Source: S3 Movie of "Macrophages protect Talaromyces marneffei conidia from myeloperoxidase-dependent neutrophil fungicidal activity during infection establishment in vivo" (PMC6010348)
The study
The authors inject spores (conidia) of Talaromyces marneffei, a fungal pathogen of humans, into zebrafish embryos and study the roles of two kinds of white blood cell, neutrophils and macrophages, when infection is being established.

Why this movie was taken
It is part of the live imaging of the first encounter between leukocytes and conidia. Conidia were injected locally into a somite (trunk muscle block) of an anaesthetised embryo; the methods give inoculation at 52 hours post fertilisation, and these experiments were done at 28°C. Green: neutrophils (mpx promoter, membrane-targeted EGFP-CAAX). Red: macrophages (mpeg1 promoter, membrane-targeted mCherry-CAAX). Blue: conidia stained with calcofluor before injection. In mpx:EGFP fish, macrophages can also carry dim green. Single panel, confocal z-stack time-lapse rendered as a 3D view. The printed clock runs from 0 to 149 min over 195 frames, about 46 s apart if evenly spaced. Scale bar 40 µm.

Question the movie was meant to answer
How, if at all, do neutrophils and macrophages move and interact with the conidia after local injection?

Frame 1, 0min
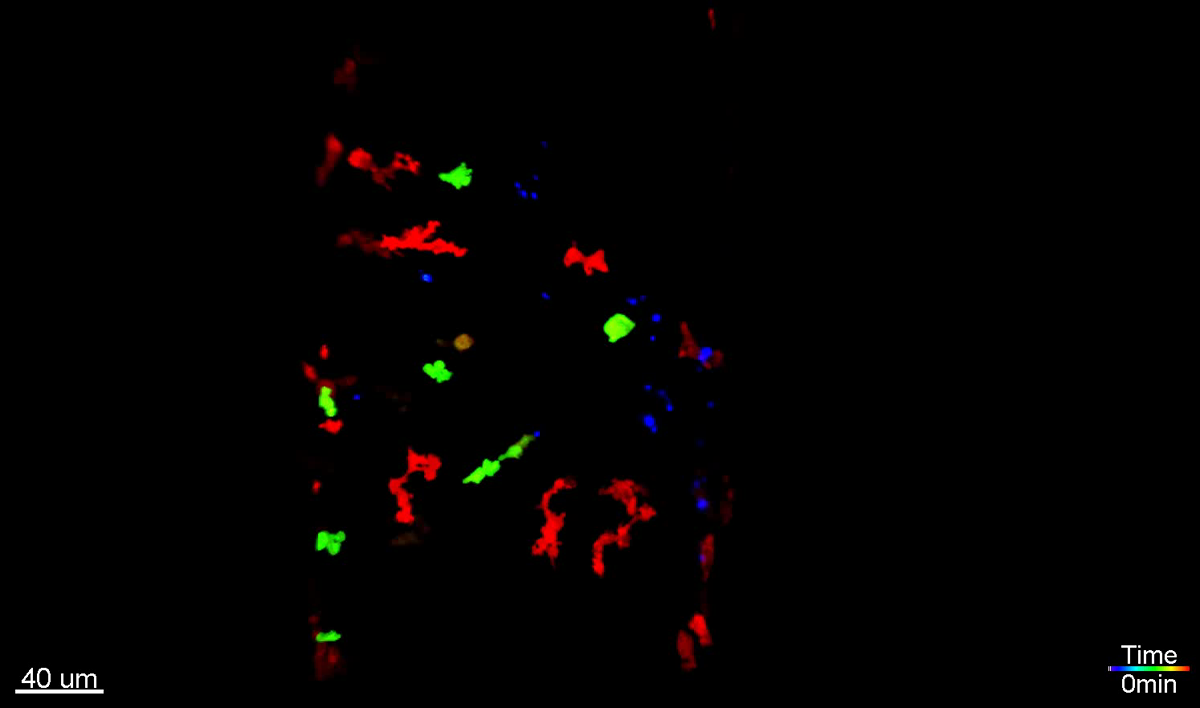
An innate immune response is beginning in the embryo's trunk muscle, where two types of phagocyte share tissue with injected *T. marneffei* conidia. At this age zebrafish have no working adaptive immunity (PMC9538531), so neutrophils and macrophages must deal with the spores. In other infections, neutrophils crawl quickly toward wound and microbial cues, while macrophages probe with long processes and engulf particles. For this fungus the outcome matters, because macrophages can kill conidia but can also shelter them. The movie asks which cell reaches the spores, and whether it takes them up. Calcofluor marks the walls of the inoculated conidia and does not report whether they are alive.

At clock zero, which may be some time after injection, most conidia still lie apart from leukocytes, as single spores a few micrometres wide or small clumps, concentrated on one side of the field. Several macrophages are stretched and branched, consistent with patrolling. Neutrophils are compact or lobed, except for an elongated one, or two end to end, whose tip meets a conidium. One rounded neutrophil sits beside a spore group, and a macrophage overlaps a clump at the margin; in this projection, neither proves uptake. A rounded cell carrying both reporters could be either cell type at this point.

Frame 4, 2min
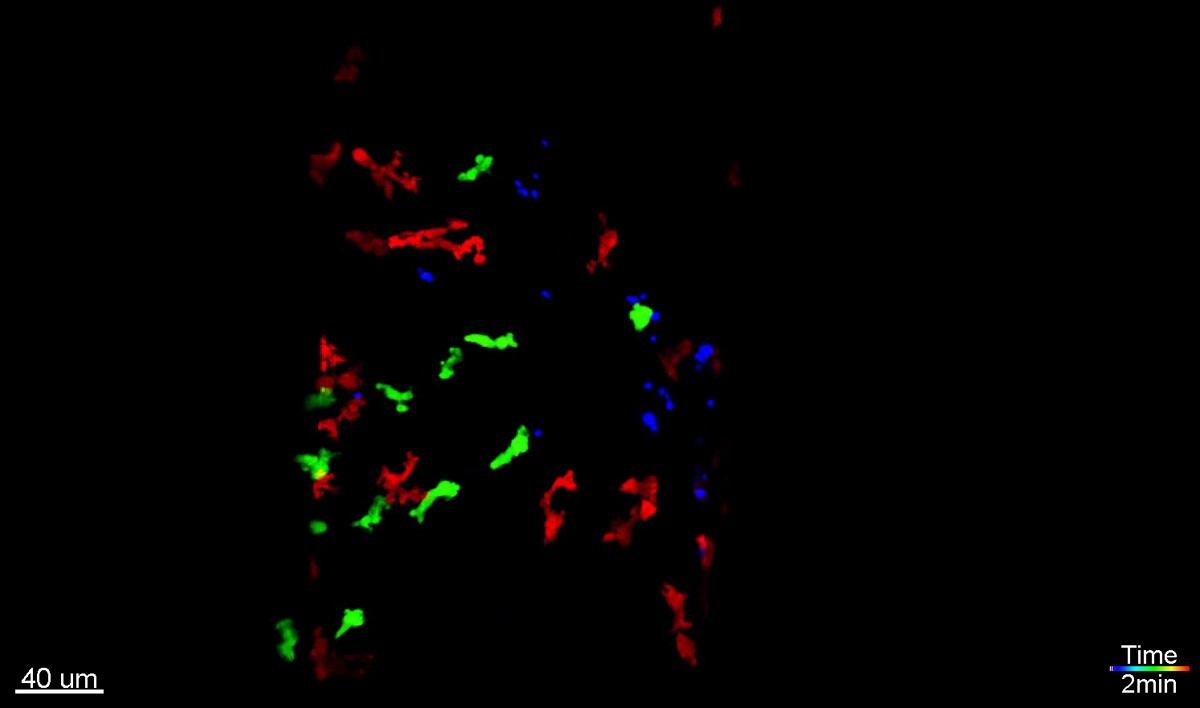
Neutrophils are migrating actively, and some are closing on conidia, while most macrophages probe from nearly fixed positions. The neutrophil beside the spore group advances about 10 µm, overlaps one conidium, then sits against its neighbours. The elongated mpx outline shortens at its rear and lies with a broad front beside the spore it was touching; one polarised cell or two overlapping neutrophils would look the same here. Both changes fit actin-driven protrusion with myosin contraction behind, perhaps guided by fungal or wound cues, but other neutrophils elongate far from spores, so targeting is unproven.

Above that spore group, a macrophage extends a long process to the conidia, then withdraws it. The spores stay put, so this looks like sampling rather than uptake.

The rounded two-reporter cell is more likely a neutrophil than a macrophage, because it becomes elongated and bright for mpx. The mpx signal briefly dropped in all cells, so newly visible neutrophils do not by themselves show recruitment.

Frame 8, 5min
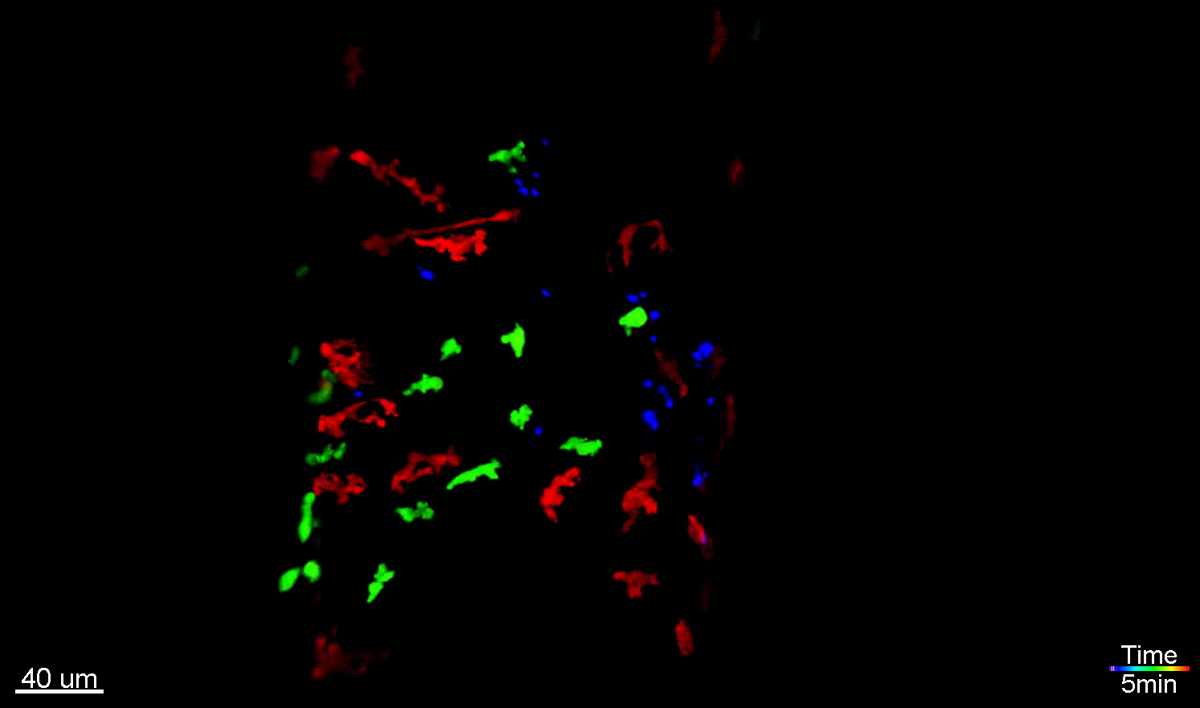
Neutrophils are now crawling with a bias toward the conidia-rich side of the tissue, although contact is not yet leading to uptake. Several from the opposite side advance about 10–25 µm in roughly 3 min, a net drift of about 4 µm/min across the tissue, which fits a shared attractant, though fungal products and damaged muscle could both supply one. The bias is incomplete, since some neutrophils mostly reshape in place.

The elongated outline beside the single spore splits into two bodies that part, so two neutrophils had been overlapping. One travels about 30 µm past the spore while the other stays close, and the spore does not move. The neutrophil at the spore group briefly overlaps its upper conidia, then draws back and leaves them behind, so this was probably sampling.

Macrophages are more mobile than they first seemed. One stretches a thin process about 25 µm farther, and another moves about 20 µm, but neither visibly collects spores.

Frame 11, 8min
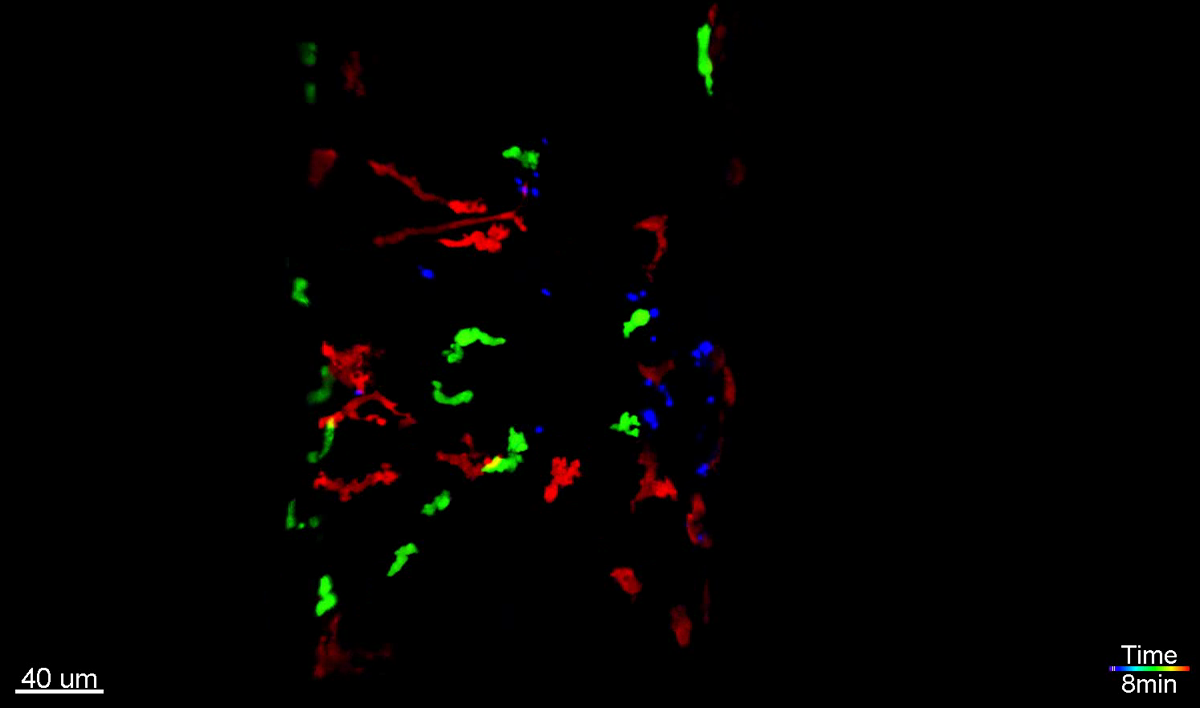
Macrophages are now making the most direct contacts with conidia. The one with the long, thin process bends its tip upward onto the upper spore cluster, and mCherry then overlaps one spore even after most of the process has pulled back. Across the tissue, a branched macrophage pushes a short arm onto a single conidium that previously lay clear of it. Both contacts suggest sampling or the start of a phagocytic cup, but neither spore visibly moves, so uptake is unproven.

Neutrophils travel faster but less consistently toward spores. One covers about 20 µm and stops beside a conidial clump, while another leaves its nearby spore and meets a second neutrophil. The second one's rear overlaps a macrophage process, perhaps through brief touching, though depth could also superimpose them. The neutrophil at the larger spore group stretches away, then rounds up against it again, so its withdrawal was not a departure.

An elongated neutrophil appears abruptly at the margin on the conidia-rich side, beyond the upper cluster, probably entering the imaged volume, perhaps from a vessel.

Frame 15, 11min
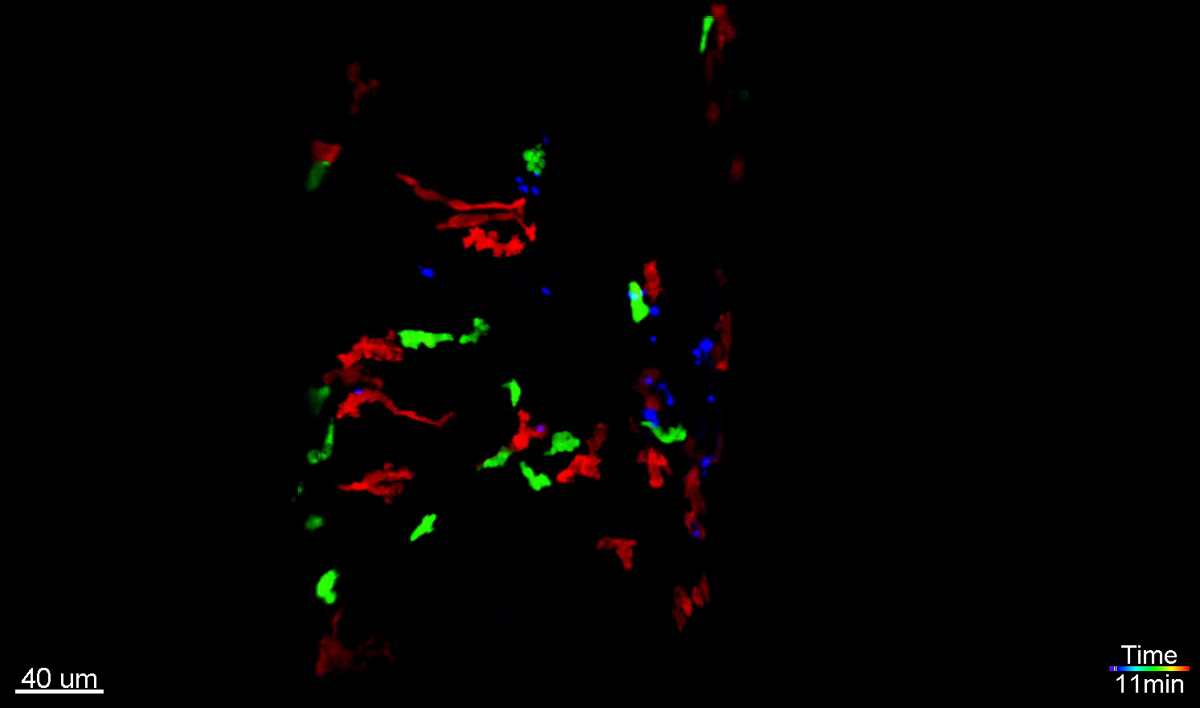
A macrophage now reaches a conidium that neutrophils touch but do not keep. Near the tissue's centre, one of two overlapping neutrophils extends onto the single spore it had been sitting beside, while a macrophage crawls in behind. Within about 2 min the neutrophils have pulled away, and the macrophage has advanced roughly 25 µm to overlap the spore. This could be the start of engulfment, a brief touch, or overlap in depth; the spore has not moved. Whether the macrophage displaced the neutrophils or they lost interest is open.

At the larger spore group, both cell types converge: a neutrophil overlaps an upper conidium, comes off it and overlaps it again, while a macrophage reaches down with a process and then draws its body after it. Contact alone does not commit either cell. The process touching the upper cluster retreats with its spores left in place, so that contact was probably sampling. Another neutrophil slides about 18 µm along a conidial clump without visibly dislodging it.

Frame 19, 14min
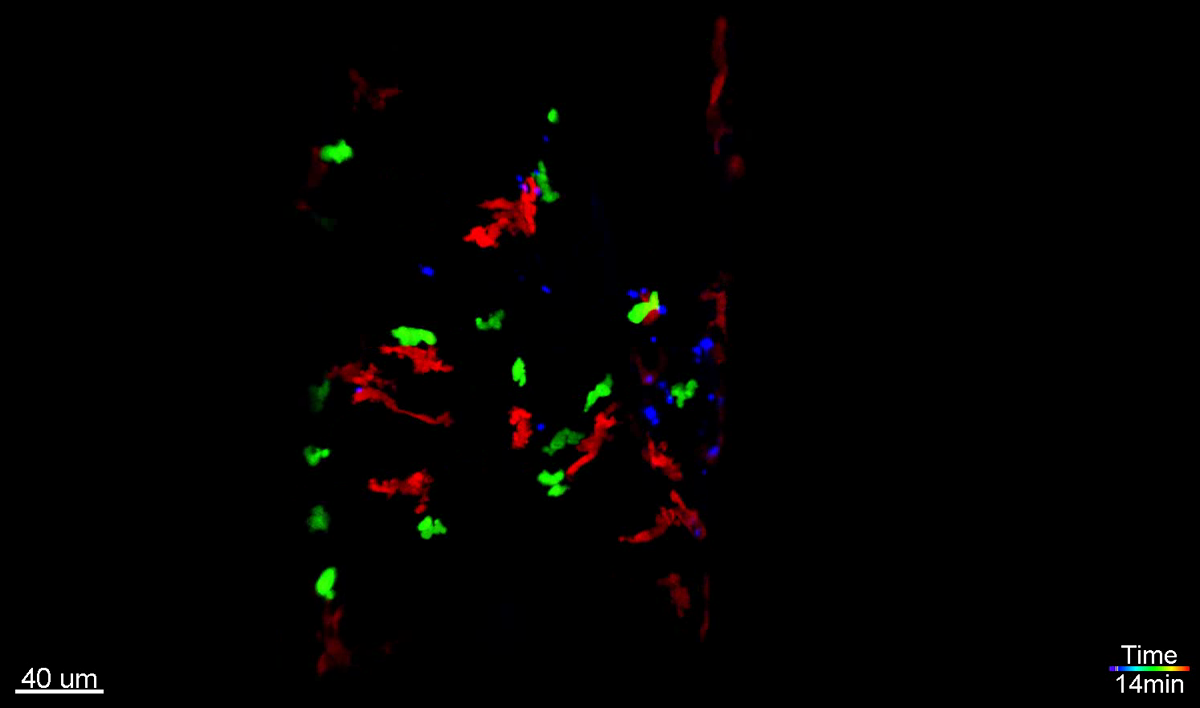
Contact is not yet committing either phagocyte to uptake, and the central macrophage shows this best. It draws off the single conidium and rounds up several micrometres away, leaving the spore where it was, so the overlap was reversible contact or superposition in depth.

At the upper cluster, another macrophage returns more strongly. Its trailing process shortens by about 30 µm while its body gathers toward the spores, and mCherry now overlaps two of them. Drawing in the rear while advancing the front fits directed movement, possibly before phagocytosis, but those spores have not shifted. A neutrophil slides down beside the same cluster. At the larger spore group, the macrophage moves down until it overlaps the neutrophil, so both types share one target.

Two central neutrophils each crawl roughly 30 µm toward the conidia-rich side, one slipping past the retreating macrophage. Their speed, near 10 µm/min, and shared direction support attraction, though neither stops at the nearby single spore.

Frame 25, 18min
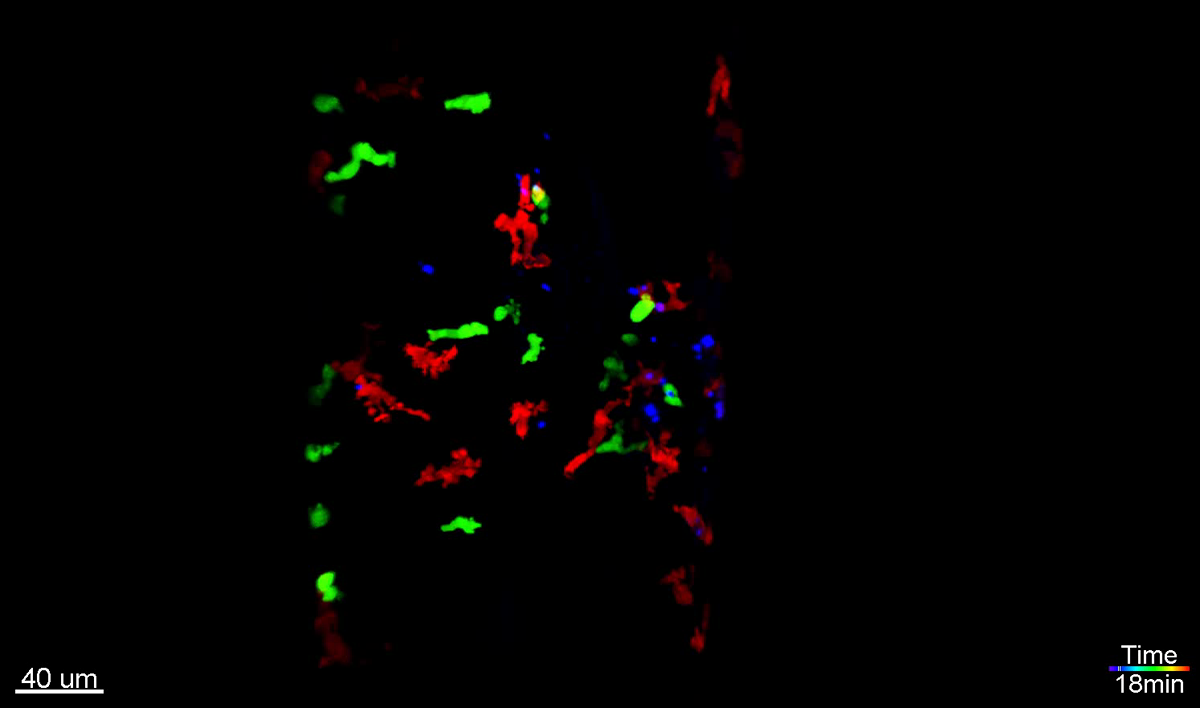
Phagocytes are now settling on conidia instead of brushing past, and uptake by both cell types probably begins here. On the conidia-rich side, a lobed neutrophil compacts around a conidium it had lain beside at 15–16 min, and calcofluor then stays within its outline for about 2 min. This could be phagocytosis, although the spores barely shift and depth is unresolved.

At the upper cluster, the macrophage keeps two arms on the spores while a neutrophil presses against one. By 18 min bright mpx signal covers that arm in projection, but in the paper's close view of the same cells (S1 Movie), which leaves out most of the neutrophil, mCherry still surrounds the conidium. The macrophage therefore probably holds it, with the neutrophil alongside.

At the larger spore group, a second macrophage crawls in about 20 µm, and mCherry now overlaps the lower conidium. Centrally, a neutrophil slides along an elongated macrophage and travels about 30 µm toward the spores, perhaps using it as a path. The central macrophage still leaves its neighbouring spore alone, so proximity alone does not trigger engulfment.

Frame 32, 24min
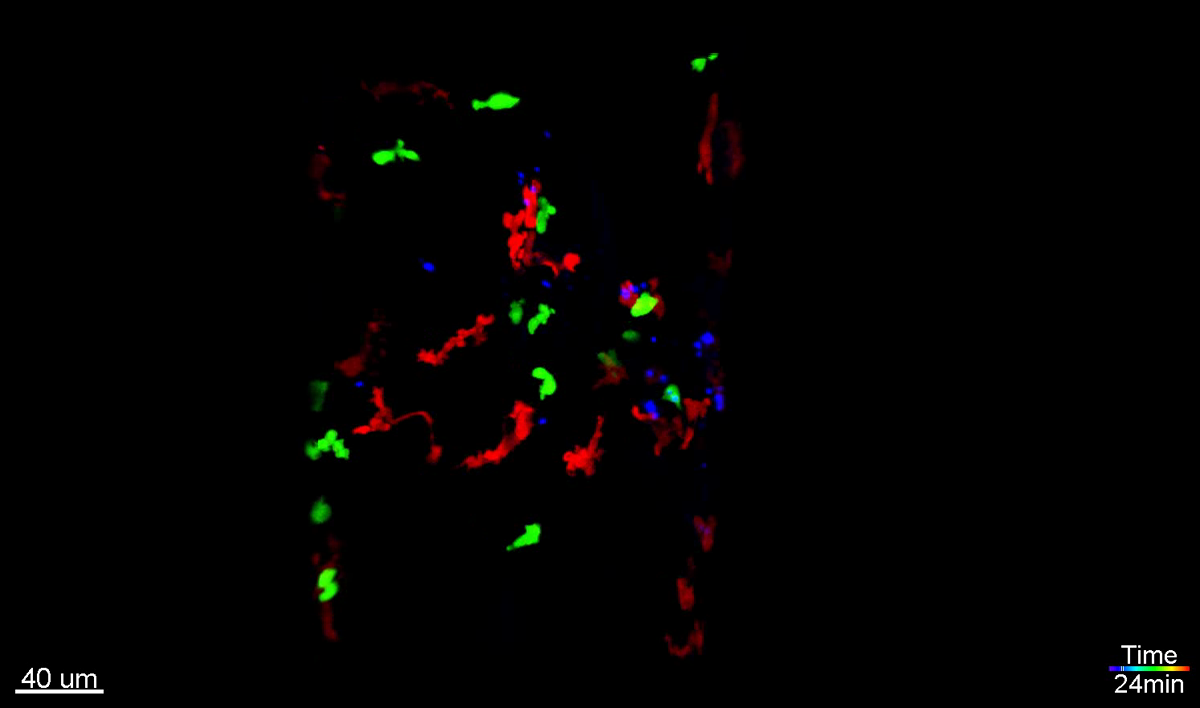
A conidium is now being moved at the larger spore group, probably by a macrophage. mCherry covers the lower conidium completely at about 19 min. The spore then crosses the neighbouring neutrophil's outline at 20–23 min and comes out on the other side inside mCherry at 24 min, about 18 µm from where it began. Macrophage membrane lines both flanks of the neutrophil, so the simplest reading is that a macrophage took up the spore and carried it past the neutrophil at another depth. A neutrophil-to-macrophage handover is also possible; such transfers, called shuttling, are described for this fungus in zebrafish (PMC6746390).

At the upper cluster, the neutrophil slips down the macrophage's flank without visible calcofluor, while mCherry still covers two spores and draws one about 7 µm inward. This favours macrophage uptake. The lobed neutrophil has now kept its calcofluor for about 8 min, strengthening the case for phagocytosis.

Elsewhere, the branched macrophage uncovers the single conidium it had touched, so that was sampling. A central neutrophil meets two others, then turns away and stops short of the lone spore.

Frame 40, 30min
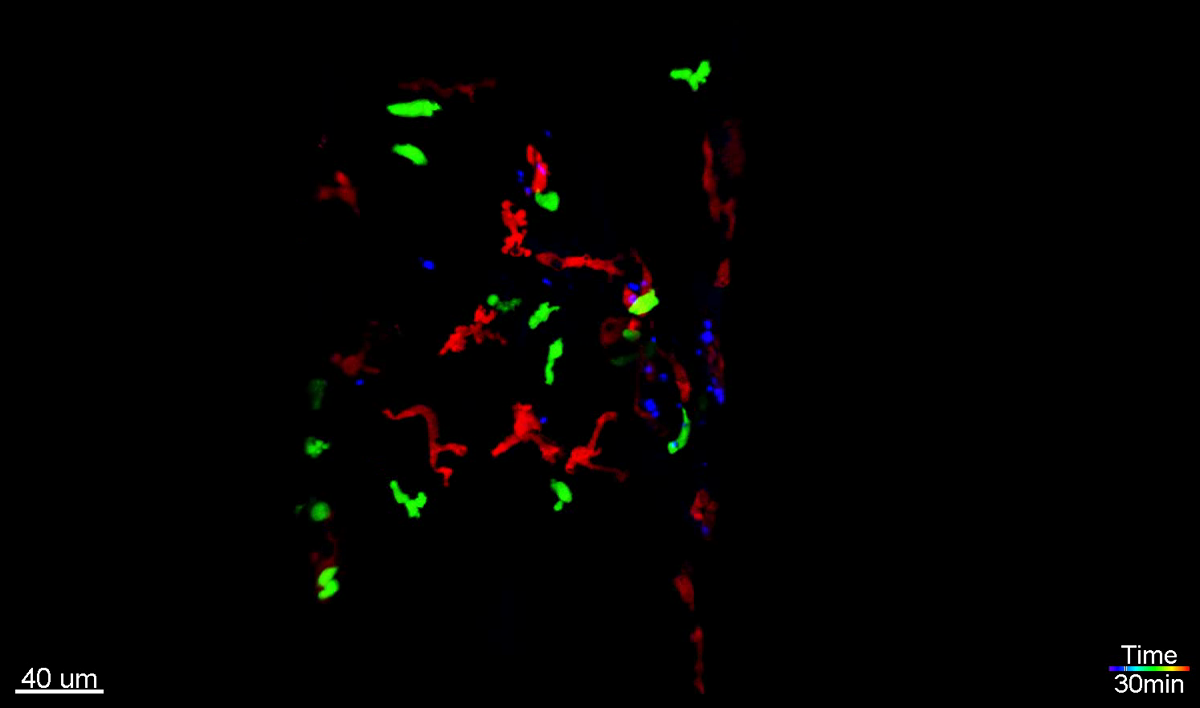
Both phagocytes now transport conidia. The lobed neutrophil on the conidia-rich side stretches and crawls about 25 µm away from the spore clump, and calcofluor travels inside its outline, ending near its far tip. The surrounding spores stay put, so this cell is carrying a conidium, probably in a phagosome, although one stuck to its surface would move the same way. Macrophages meanwhile spread thin arcs along both sides of the spores it left.

At the larger spore group, the conidium taken into mCherry moves 6–8 µm up and back within the macrophage while its neighbours stay still. At the upper cluster, the macrophage parts from a companion below and extends upward, carrying one spore about 8 µm with it and covering another. A third slips out of its retracting arm and lies exposed at its edge, so holding can still be reversed. From below, an mCherry extension reaches about 20 µm farther to the macrophage at the larger group; it could be a process or a separate cell.

Recruitment remains mixed: one neutrophil crawls about 40 µm inward from the far margin, while another moves nearly 40 µm away from the spores.

